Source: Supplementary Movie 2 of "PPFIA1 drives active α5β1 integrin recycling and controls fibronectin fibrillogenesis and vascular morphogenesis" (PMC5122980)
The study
The authors use cultured primary human umbilical artery endothelial cells, and zebrafish embryos, to ask how α5β1 integrin and newly made fibronectin are trafficked to the cell surface, and whether the cytoplasmic adaptor protein PPFIA1 (liprin-α1) is involved.

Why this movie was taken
To view a trans-Golgi network marker, PPFIA1 and adhesion sites together near the glass-facing surface of a living cell. One region of an endothelial cell is shown in a single merged panel. The cell was co-transfected with ST-GFP (green; sialyltransferase, marker of the trans-Golgi network and of vesicular post-Golgi carriers), PPFIA1-Cherry (red) and vinculin-CFP (blue; adhesion site protein). No silencing is mentioned for this cell. Live time-lapse TIRF microscopy, 63x/1.47 oil objective, laser penetration depth 90 nm, 37 °C, 5% CO2. 39 frames; the frame interval is not stated, and no clock or scale bar is visible in the frames seen.

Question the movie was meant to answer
How do the green, red and blue signals behave over time, and how are they positioned relative to one another?

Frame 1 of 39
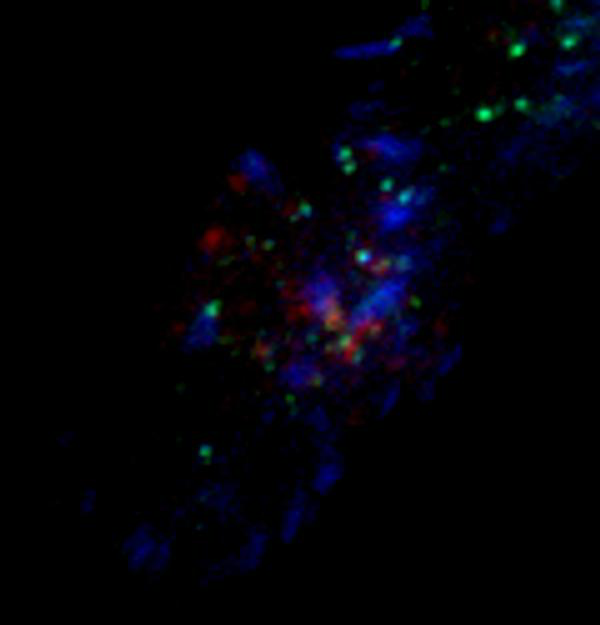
This endothelial cell grips the glass through adhesion sites, where integrins bind matrix such as fibronectin outside and connect through adaptors, including vinculin, to actin inside. It must also supply those sites with new material: in general, secretory cargo leaves the trans-Golgi network in carriers that motors move along microtubules to the plasma membrane, where they dock and fuse; in HeLa cells fusion is concentrated beside focal adhesions (PMC6605799). PPFIA1 is liprin-α1, from a family of cytoplasmic scaffolds that organise vesicle release at synapses; elsewhere it belongs to cortical complexes that capture microtubules close to adhesions without overlapping them (PMC4995097). It could therefore help link carriers to adhesions, and the movie asks whether the three meet at the basal surface.

With TIRF reaching only about 90 nm, the carriers seen here already lie close to the basal membrane. Vinculin forms elongated plaques along the cell's edges and broader ones further in, so the cell is well attached. PPFIA1 gathers in irregular patches beside the inner plaques, often at their ends, overlapping vinculin only partly. ST-GFP marks separate puncta, probably post-Golgi carriers, several abutting plaques and some coinciding with PPFIA1; others lie away from both, including a loose row that may follow a microtubule. Some puncta also carry vinculin-channel signal, which could be GFP bleed-through. One frame shows proximity, not docking, fusion or direction of travel.

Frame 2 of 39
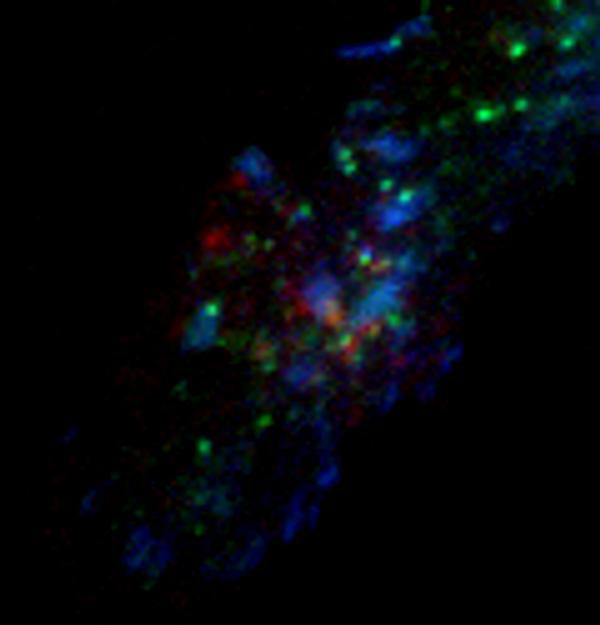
The cell keeps its adhesions and their PPFIA1 patches in place while a minority of carriers shift around them. Vinculin plaques hold their positions and outlines, and PPFIA1 still sits at the ends and flanks of the inner ones, so both look like stable platforms over this interval. Most bright ST-GFP puncta also stay put, including the pair by the upper inner plaque, which suggests tethering or pausing near the membrane. Others are more mobile: a punctum beside the large central plaque is gone and one now lies closer to its flank, nearer the PPFIA1 strip at the plaque's inner end, and another appears further toward the lower part of the cell. These could be short moves, or one carrier leaving the TIRF layer as another enters.

ST-GFP signal also rises diffusely, even across the plaques; such a broad change is probably focus or display scaling, not cargo delivery. At two puncta the vinculin-channel and ST-GFP signals are now offset. GFP bleed-through recorded at a slightly different moment would do this if those carriers moved between the two exposures, so the offset is not evidence for vinculin on carriers.

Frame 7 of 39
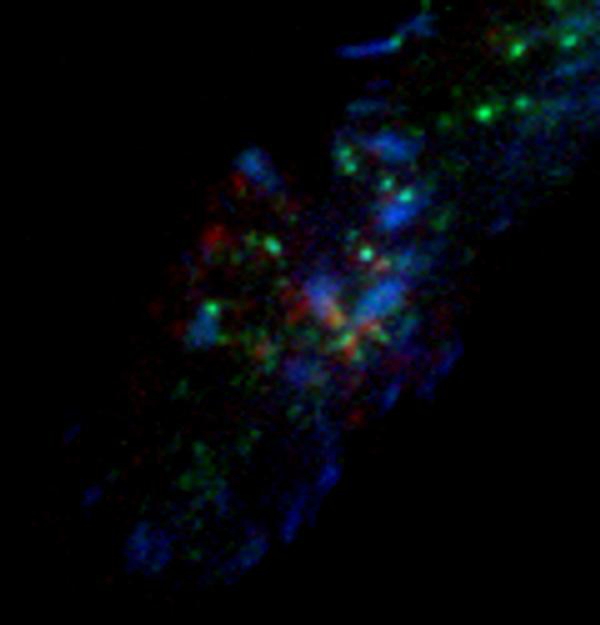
The cell moves two carriers across the basal cortex while its adhesions stay in place. One ST-GFP punctum starts inward of the upper-left vinculin plaque, runs one way in uneven steps in the direction of the left-hand PPFIA1 patch, then nearly stops. The path suggests motor-driven transport along a microtubule. It ends beside a smaller ST-GFP punctum that has sat there throughout, still further from the PPFIA1 patch than the whole distance it has just covered. The stop therefore looks more like a shared pausing site or the end of a track than capture by PPFIA1.

A second carrier, on the flank of the large central plaque, appears to slide round to the plaque's inner end over about two frames and then stays beside the outer end of the PPFIA1 strip, so here a carrier does come to rest next to PPFIA1.

During the first carrier's run, vinculin-channel signal sits just ahead of the punctum, then overlaps it once it slows, as expected of GFP bleed-through recorded slightly later. Two puncta toward the lower part of the cell disappear, one early and one later; fusion or withdrawal from the TIRF layer could explain these losses. Other carriers beside plaques remain, as do the PPFIA1 patches, so carrier traffic does not require visible adhesion remodelling.

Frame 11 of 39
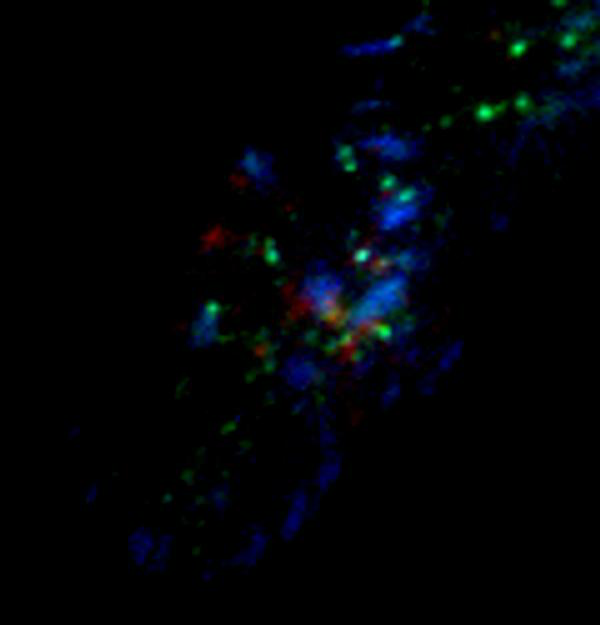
The cell builds up ST-GFP beside the large central adhesion, where PPFIA1 is already concentrated. At that plaque's inner end, which meets the outer end of a PPFIA1 strip, a modest ST-GFP punctum already sits at the start of the interval, where the carrier from the plaque's flank came to rest. It dims slightly, then roughly doubles in brightness over the last two frames while long-lived puncta elsewhere change little, so display scaling does not explain the rise. The parked carrier probably settled closer to the membrane, or further cargo joined it. This fits local delivery to the adhesion, but the signal persists without a flash and spread, so fusion is not shown.

The carrier that ran toward the left-hand PPFIA1 patch gets no closer. It slips a short way sideways, which exposes the older stationary punctum it had stopped against, so the two now show as touching neighbours. It remains stalled at a clear distance from the patch.

Inner adhesions and the main PPFIA1 patches stay in place. The final loss of haze and weak patches affects all three markers, so it probably reflects focus or scaling rather than PPFIA1 dispersal.

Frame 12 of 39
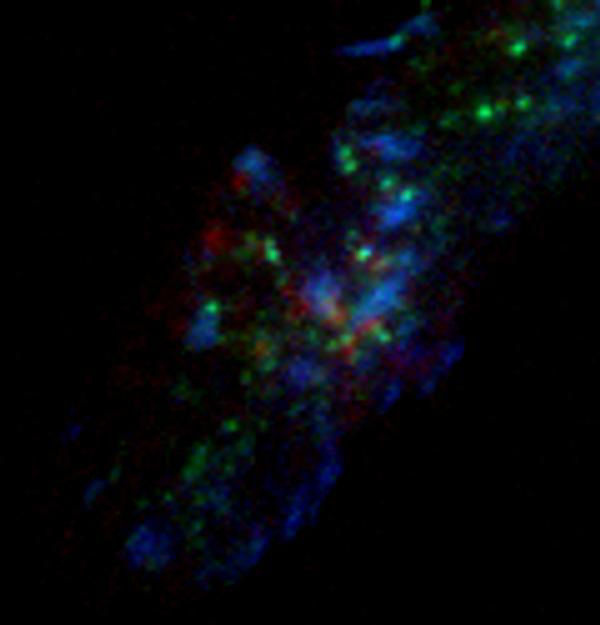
The cell keeps its adhesions, PPFIA1 patches and most carriers in place over this single step. The vinculin plaques and the PPFIA1 at their flanks hold position, and the paired ST-GFP puncta inward of the left-hand PPFIA1 patch stay stalled, still separated from it. Weak signal returns across the cell's footprint in all three markers together, which supports my reading that its earlier loss was focus or scaling, not PPFIA1 dispersal.

The one candidate for a local change is the carrier that had just brightened at the inner end of the large central adhesion. Its ST-GFP punctum dims and stretches slightly along the PPFIA1 patch. It could be moving, withdrawing a little from the membrane or releasing some cargo, but other puncta also look softer, so focus may explain much of this. A remnant persists without a spreading flash, so full fusion is not shown. Carriers can evidently linger beside adhesions, with proximity alone not proving delivery.

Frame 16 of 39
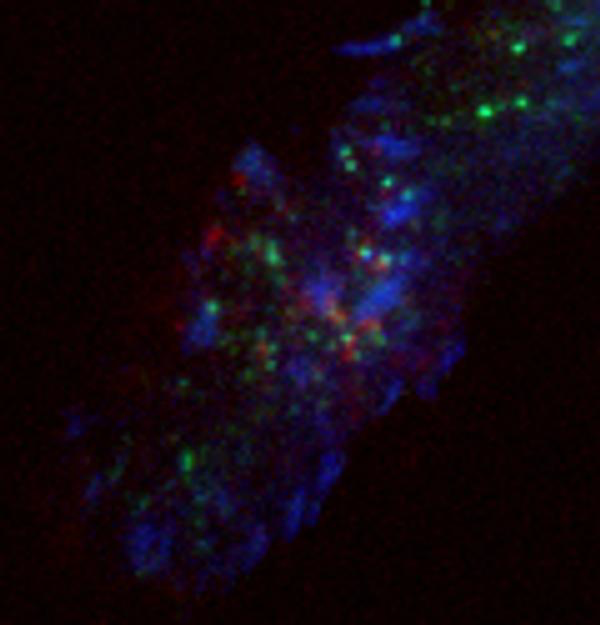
The cell keeps carriers cycling through the TIRF layer around inner adhesions that stay anchored. At the inner end of the large central plaque, the ST-GFP carrier that had dimmed brightens again beside PPFIA1 for three frames, then falls sharply. This makes full cargo release at the earlier dimming unlikely: the carrier probably shifts in depth, or another replaces it. As it fades, a compact punctum at the inner end of the same PPFIA1 strip stands out, but it has been there from the start and is not a new arrival. At the PPFIA1 spot near the plaque's opposite end, faint ST-GFP nearly doubles in the last frame, so a carrier has probably arrived or settled there. PPFIA1-rich zones are evidently among the places where carriers pause.

Beside the upper inner plaque, away from visible PPFIA1, a bright punctum lasts only one frame. Its later-recorded vinculin-channel signal is already there in the frame before and gone in its own, so it came and left within about one frame interval; it could have fused, passed through or withdrawn. In the lower part of the cell, one punctum steps outward over three frames, perhaps along a microtubule, while small vinculin plaques at that margin creep slightly toward the cell body.

The final rise in background extends beyond the cell, so it reflects display scaling, not PPFIA1 or vinculin redistribution.

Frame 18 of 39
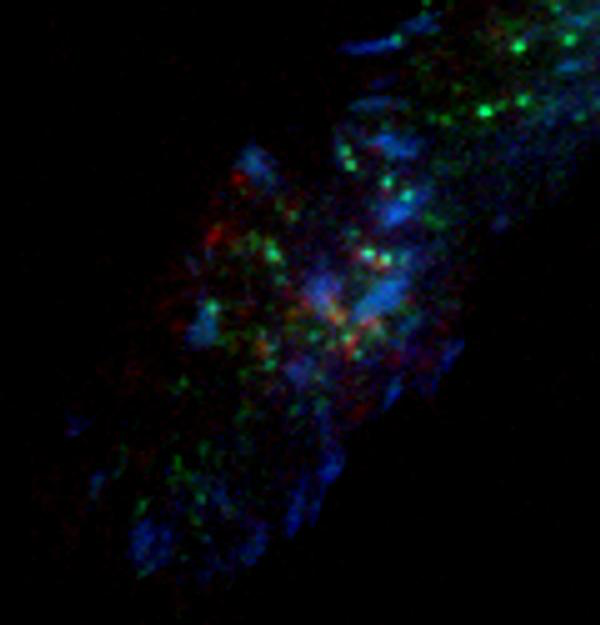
The cell loses a bright carrier from the basal layer in its lower part while inner adhesions and PPFIA1 patches stay anchored. The ST-GFP punctum broadens and dims, then leaves only weak, scattered puncta, one of them a little further outward where the carrier's earlier path would lead. It may have moved on deeper in the cell, broken up or begun to fuse; with no bright, spreading flash, fusion is not shown. No vinculin plaque or strong PPFIA1 patch lies right beside it, so this turnover is not confined to visible adhesions.

Around the large central plaque, the long-lived ST-GFP carrier at the inner end of the PPFIA1 strip remains. At the strip's outer end, the spot whose carrier had just faded brightens for one frame and fades again, so ST-GFP flickers at one place rather than on a separate neighbour, probably a carrier moving in depth. Near the plaque's other end, the carrier on the PPFIA1 spot gains signal and now stands out beside its older neighbour without merging with it, which fits loose tethering.

Vinculin plaques gain ST-GFP-channel signal almost everywhere at once as the background outside the cell falls. This points to display scaling, possibly with CFP bleed-through, rather than cargo arriving at every adhesion.

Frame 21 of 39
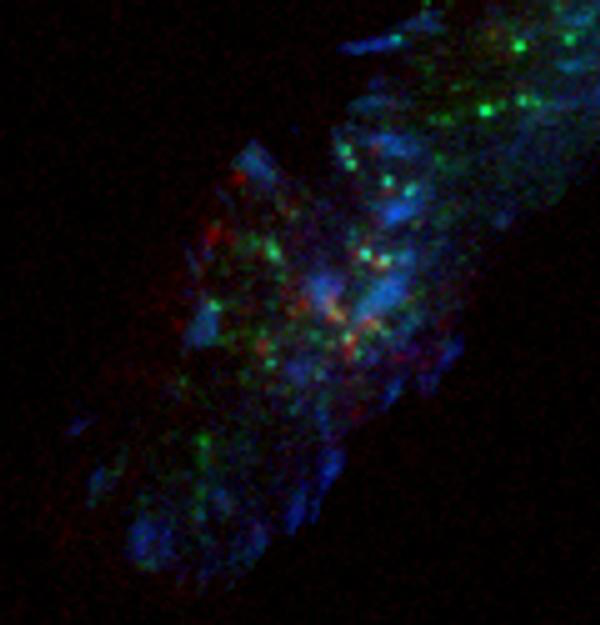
The cell brings a new carrier into the basal layer of its lower part, where an earlier one was lost. After a frame with only weak, scattered ST-GFP signal there, a compact punctum appears and is a short step closer to the cell body in the next frame, above a column of fainter puncta. It has no vinculin-channel signal in the frame where it appears, unlike stationary puncta, so it was probably already moving between exposures. It may have descended into the TIRF layer or travelled along a microtubule, but one small step does not establish directed transport. No vinculin plaque or strong PPFIA1 patch adjoins it, so carriers reach this membrane away from visible adhesions too.

Around the large central plaque, the carriers at the inner end of the PPFIA1 strip and near the plaque's opposite end keep their places, which supports prolonged pausing there without showing that PPFIA1 holds them.

Stationary puncta in the upper row and beside the plaques carry vinculin-channel signal in much the same proportion to ST-GFP, about half, so GFP bleed-through explains most of that overlap. Inner adhesions and main PPFIA1 patches remain anchored; the final background rise is display scaling.

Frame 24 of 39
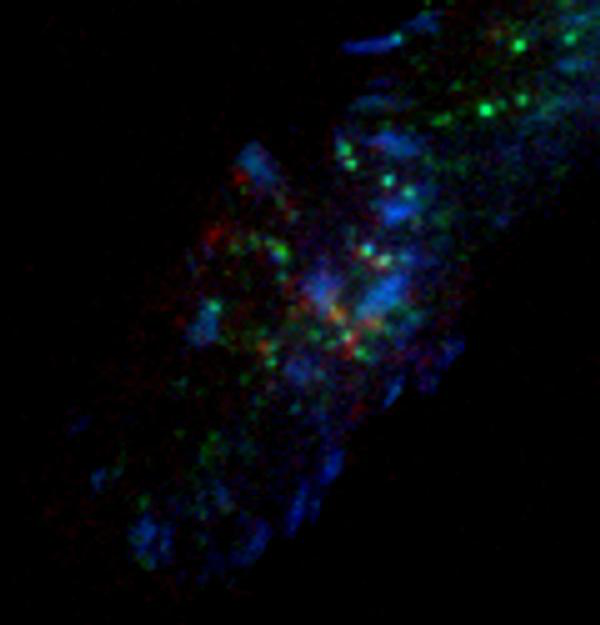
The cell lets a long-stalled carrier jiggle away from PPFIA1 while its inner adhesions hold. The elongated ST-GFP structure inward of the left-hand PPFIA1 patch barely moves for two frames, then becomes more compact and steps toward the cell interior in the last one. The stall was therefore loose, perhaps a motor pausing or a weak tether, and this further weakens capture by PPFIA1. Vinculin-channel signal now lies on the side the carrier came from, not ahead of the step. As bleed-through recorded slightly later, it suggests the carrier was already swinging back before the second exposure; vinculin recruitment to it is not needed.

In the lower part, the newly arrived carrier dims within one frame to a faint cluster, so directed movement there gains no support. Beside the large central plaque, carriers remain at the PPFIA1 patches, and the one near the inner end of the strip brightens slightly in the last frame, perhaps settling closer to the membrane. No spreading flash shows fusion. The fading haze and weaker peripheral plaques probably reflect display scaling or focus, not adhesion disassembly.

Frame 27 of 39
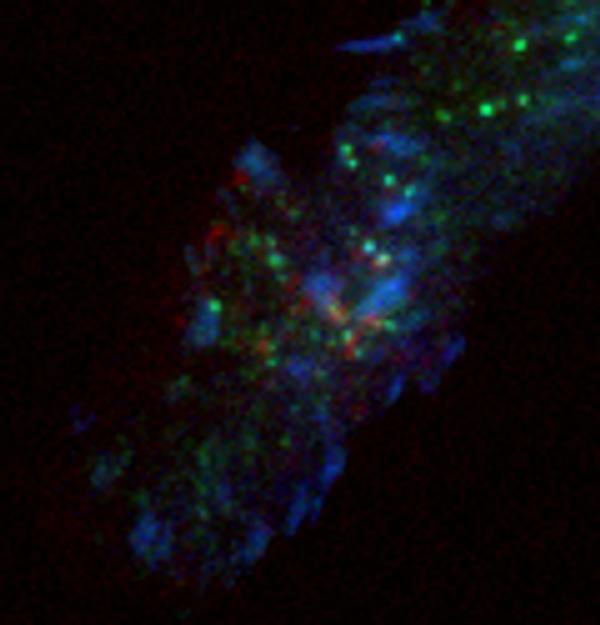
The cell brings a carrier back to the large central adhesion, at a spot where PPFIA1 is concentrated and where ST-GFP has built up and faded before. Faint ST-GFP at the outer end of the PPFIA1 strip under that plaque becomes a distinct punctum over two frames and then stays. It probably descended into the TIRF layer or slid in from nearby. Repeated use of one place suggests a preferred pausing site, though the movie cannot say whether PPFIA1, the adhesion or a microtubule end makes it one. The neighbour that brightened earlier, nearer the strip's inner end, dims but remains, so the newcomer is not that carrier relocated. No flash and spread shows fusion.

The carrier inward of the left-hand PPFIA1 patch does not continue its inward step but drifts back, so that step was loose jiggling rather than directed departure. Near the central plaque's opposite end, vinculin-channel signal separates from one ST-GFP punctum for one frame, then realigns, which favours motion between exposures.

In the upper row, diffuse signal sharpens into a punctum in line with the others, which fits a shared track. Inner adhesions and main PPFIA1 patches hold.

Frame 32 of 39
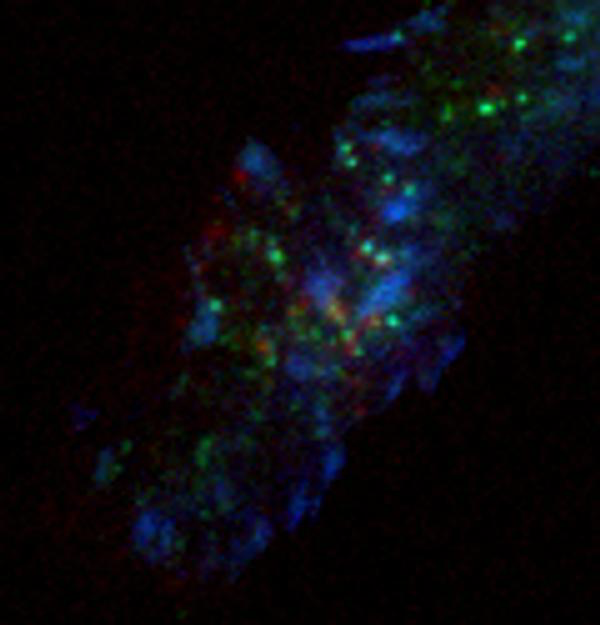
The cell holds a carrier at the large central adhesion and seems to draw it closer to the membrane, while another carrier shuttles in place. At the outer end of the PPFIA1 strip, the recently arrived ST-GFP punctum nearly keeps its position but becomes more compact and brighter, most clearly in the last two frames. Since TIRF excitation falls steeply with depth, it may be settling downward, or gaining cargo; without a flash and spread, fusion is still not shown.

In the upper part of the cell, a small PPFIA1 spot appears close to the brightest carrier of the upper row and stays in the last two frames, where no PPFIA1 was visible before. That carrier was already parked there, so PPFIA1 arrives after it; PPFIA1 may be assembling on the membrane, or the spot may have moved in from deeper.

The carrier inward of the left-hand PPFIA1 patch steps sideways midway through, then returns within a frame, which supports loose tethering or brief motor engagement over directed departure. Vinculin-channel signal twice appears where ST-GFP lies in the next frame, once on the way out and once on the way back. This strongly favours GFP bleed-through recorded slightly later, not vinculin on the carrier.

The other carriers beside the central plaque, the main PPFIA1 patches and the inner adhesions stay anchored.

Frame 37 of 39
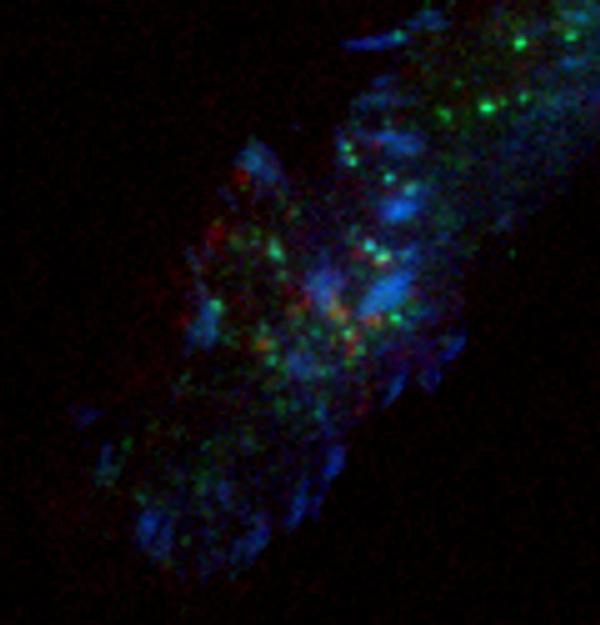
The cell keeps its carriers around the central plaque while those in its lower part turn over quickly. At the outer end of the PPFIA1 strip, the ST-GFP punctum shifts slightly along the central plaque's flank, a little further from the strip, dims for one frame, then brightens again. Its brightness fluctuates rather than rising further, which suggests loose tethering with small depth changes.

In the upper row, the small PPFIA1 spot persists for several frames and is lost by the last one, while the bright carrier next to it neither moves nor dims. So PPFIA1 can gather and leave near a parked carrier without visibly changing it.

In the lower part, the diffuse ST-GFP cluster disperses, then a punctum appears away from strong PPFIA1 and vinculin plaques, persists for three frames, brightens in the last, and vanishes by the next. Fusion is possible, but without a visible spread, withdrawal or rapid departure fits equally well. Its vinculin-channel overlap is lost in that last frame, perhaps because it left between exposures. A second punctum, just inward of a peripheral plaque, brightens mid-interval while edging inward, then fades.

The inner plaques and the main PPFIA1 patches hold, so these carrier changes do not depend on their rearrangement.

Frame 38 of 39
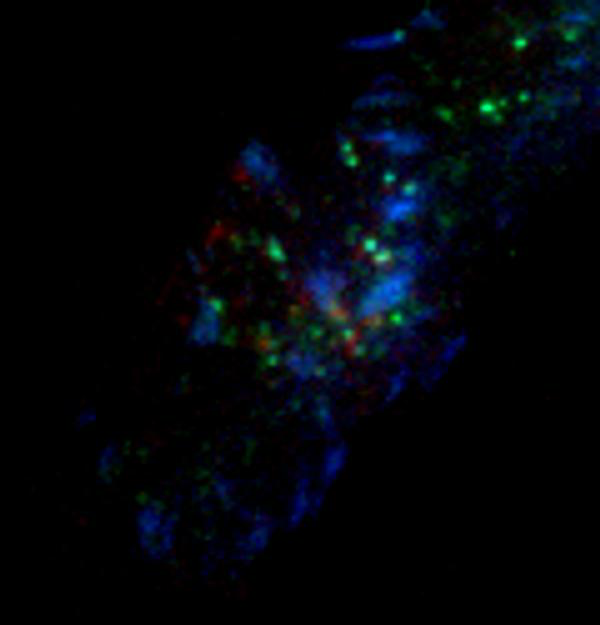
The cell keeps its adhesions, main PPFIA1 patches and most bright carriers in place over this single step. Around the large central plaque, the pair of ST-GFP puncta near the end away from the PPFIA1 strip stays put without merging, and the elongated carrier inward of the left-hand PPFIA1 patch also remains, well short of it. Such persistence fits carriers paused or loosely tethered at the cortex rather than fusing.

The ST-GFP punctum at the outer end of the PPFIA1 strip also holds position and brightness, but its vinculin-channel signal drops out while other stationary carriers keep theirs. If that signal is bleed-through recorded slightly later, the carrier may have shifted or left between the two exposures; it lost this signal briefly once before and recovered, so departure is not certain.

Carriers in the upper row and beside the upper inner plaques persist with little or no visible PPFIA1 next to them, so long pauses do not require it. In the lower part, no new distinct punctum replaces the one that vanished. The weak signal that fades there and elsewhere does so in all three markers, so focus or display scaling is likelier than PPFIA1 dispersal or adhesion loss.

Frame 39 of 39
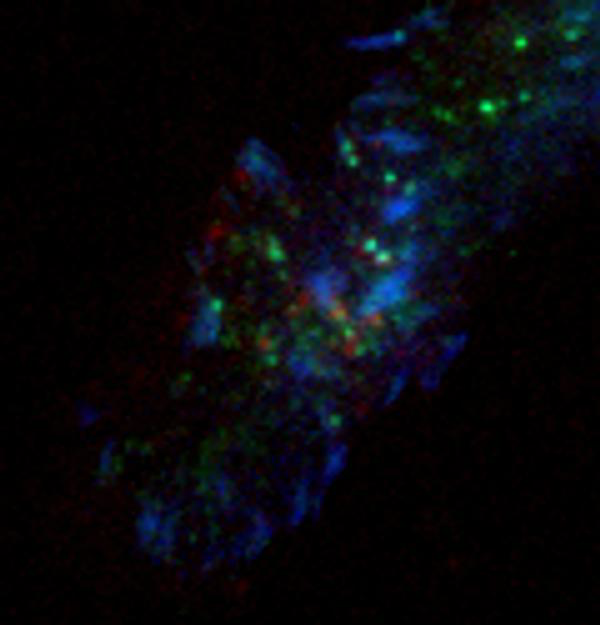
The cell loses the carrier beside its large central adhesion, which had lingered at the outer end of the PPFIA1 strip. That compact ST-GFP punctum fades to a trace within one step, while its neighbours, including the pair near the plaque's opposite end, stay. Its vinculin-channel signal was already missing one frame earlier, which suggests that it went quickly, between two exposures of that frame. It may have fused: a diffuse ST-GFP and vinculin-channel patch lies just beyond its position. But a weaker patch was already there, the background rises beyond the cell, and no halo surrounds the lost punctum in either frame, so withdrawal or rapid departure remains equally possible. Long pausing does not exclude later fusion.

Toward the lower part, a punctum appears just inward of a peripheral vinculin plaque, without strong PPFIA1, close to where another came and faded a few frames before. It is probably arriving from deeper cytoplasm, sliding in, or the same carrier returning to the TIRF layer.

Inner vinculin plaques and the main PPFIA1 patches hold to the end. The movie therefore shows carriers turning over around stable inner adhesions, some beside PPFIA1, without proving that PPFIA1 captures them.

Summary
The endothelial cell keeps long-lived inner vinculin adhesions supplied with membrane traffic, while PPFIA1 forms equally persistent patches at the ends and flanks of some of them. Many ST-GFP puncta, probably post-Golgi carriers, linger near the basal membrane throughout; a minority turn over. One carrier runs in the direction of the left-hand PPFIA1 patch (frames 2–7) but stops beside an older ST-GFP punctum, further from the patch than the distance it travelled, and then only jiggles. Another seems to slide round the large central plaque to the outer end of its PPFIA1 strip (1–4). That one spot is used repeatedly: ST-GFP builds up there (10–15), flickers and fades (16–18), returns (25), brightens (29–38) and is lost (39). A further carrier settles on the PPFIA1 spot near the plaque's opposite end at 16–18 and stays. In the lower part, carriers leave (17–18, 36–37) and arrive (20–21, 39), mostly away from strong PPFIA1. Fusion is never clearly shown.

Vinculin plaques at the lower-left margin creep toward the cell body from about frame 7 onward. The tip plaque shifts by roughly a third of its length and one small outer plaque by about its own length, after removing the small drift shared by inner plaques and carriers. That margin is probably retracting slowly under actomyosin tension. The frame interval is unknown, so I cannot give rates.

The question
The movie answers this partly. It clearly shows three behaviours: vinculin plaques persist, with sliding at one margin; the main PPFIA1 patches persist, with one short-lived spot; ST-GFP puncta range from stationary to transient. PPFIA1 adjoins and partly overlaps a subset of inner plaques (1, 11, 21, 32, 39), while many peripheral plaques have little. About 8 of 30 long-lived ST-GFP puncta lie on or beside a persistent PPFIA1 patch. That is more than expected from the small area these zones cover, but all are in the central part of the cell, where carriers and adhesions crowd together too. Most long-lived puncta have no visible PPFIA1. Proximity is therefore supported, but capture, docking, fusion and a need for PPFIA1 are not. Vinculin-channel signal on puncta is largely GFP bleed-through recorded slightly later: it is about half the ST-GFP signal almost everywhere, and on moving puncta it appears where ST-GFP lies next. In the paper's Movie 1, where vinculin carries a red tag instead, the puncta show much less of it.

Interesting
First, the outer end of the central PPFIA1 strip hosts ST-GFP again and again. It may be a cortical docking site where microtubules end, like the secretion hotspots described beside focal adhesions in HeLa cells (PMC6605799). The recurrence is clear, its cause is not. Labelled microtubules, a pH-sensitive cargo reporter and PPFIA1 silencing would test whether carriers are captured and fuse there.

Second, a small PPFIA1 spot forms close to the brightest upper-row carrier, lasts about six frames (31–36) and goes, while the carrier stays parked. PPFIA1 is thus not uniformly static, and its arrival does not visibly change that carrier. It happens once, so it may be chance; more cells, with endogenously tagged PPFIA1, would show whether such spots track carriers.

Third, lower-left peripheral plaques slide inward while inner ones hold. This could mean weakened integrin–matrix coupling at a retracting edge, or plaques growing at one end while shrinking at the other; low PPFIA1 there may be coincidental. I am confident of the displacement, but not its cause. Tracking with fiducial beads, traction force microscopy and myosin inhibition would test it. Staining active α5β1, fibronectin and endogenous PPFIA1 would also show whether the PPFIA1-bearing inner plaques are a distinct, α5β1-rich class.

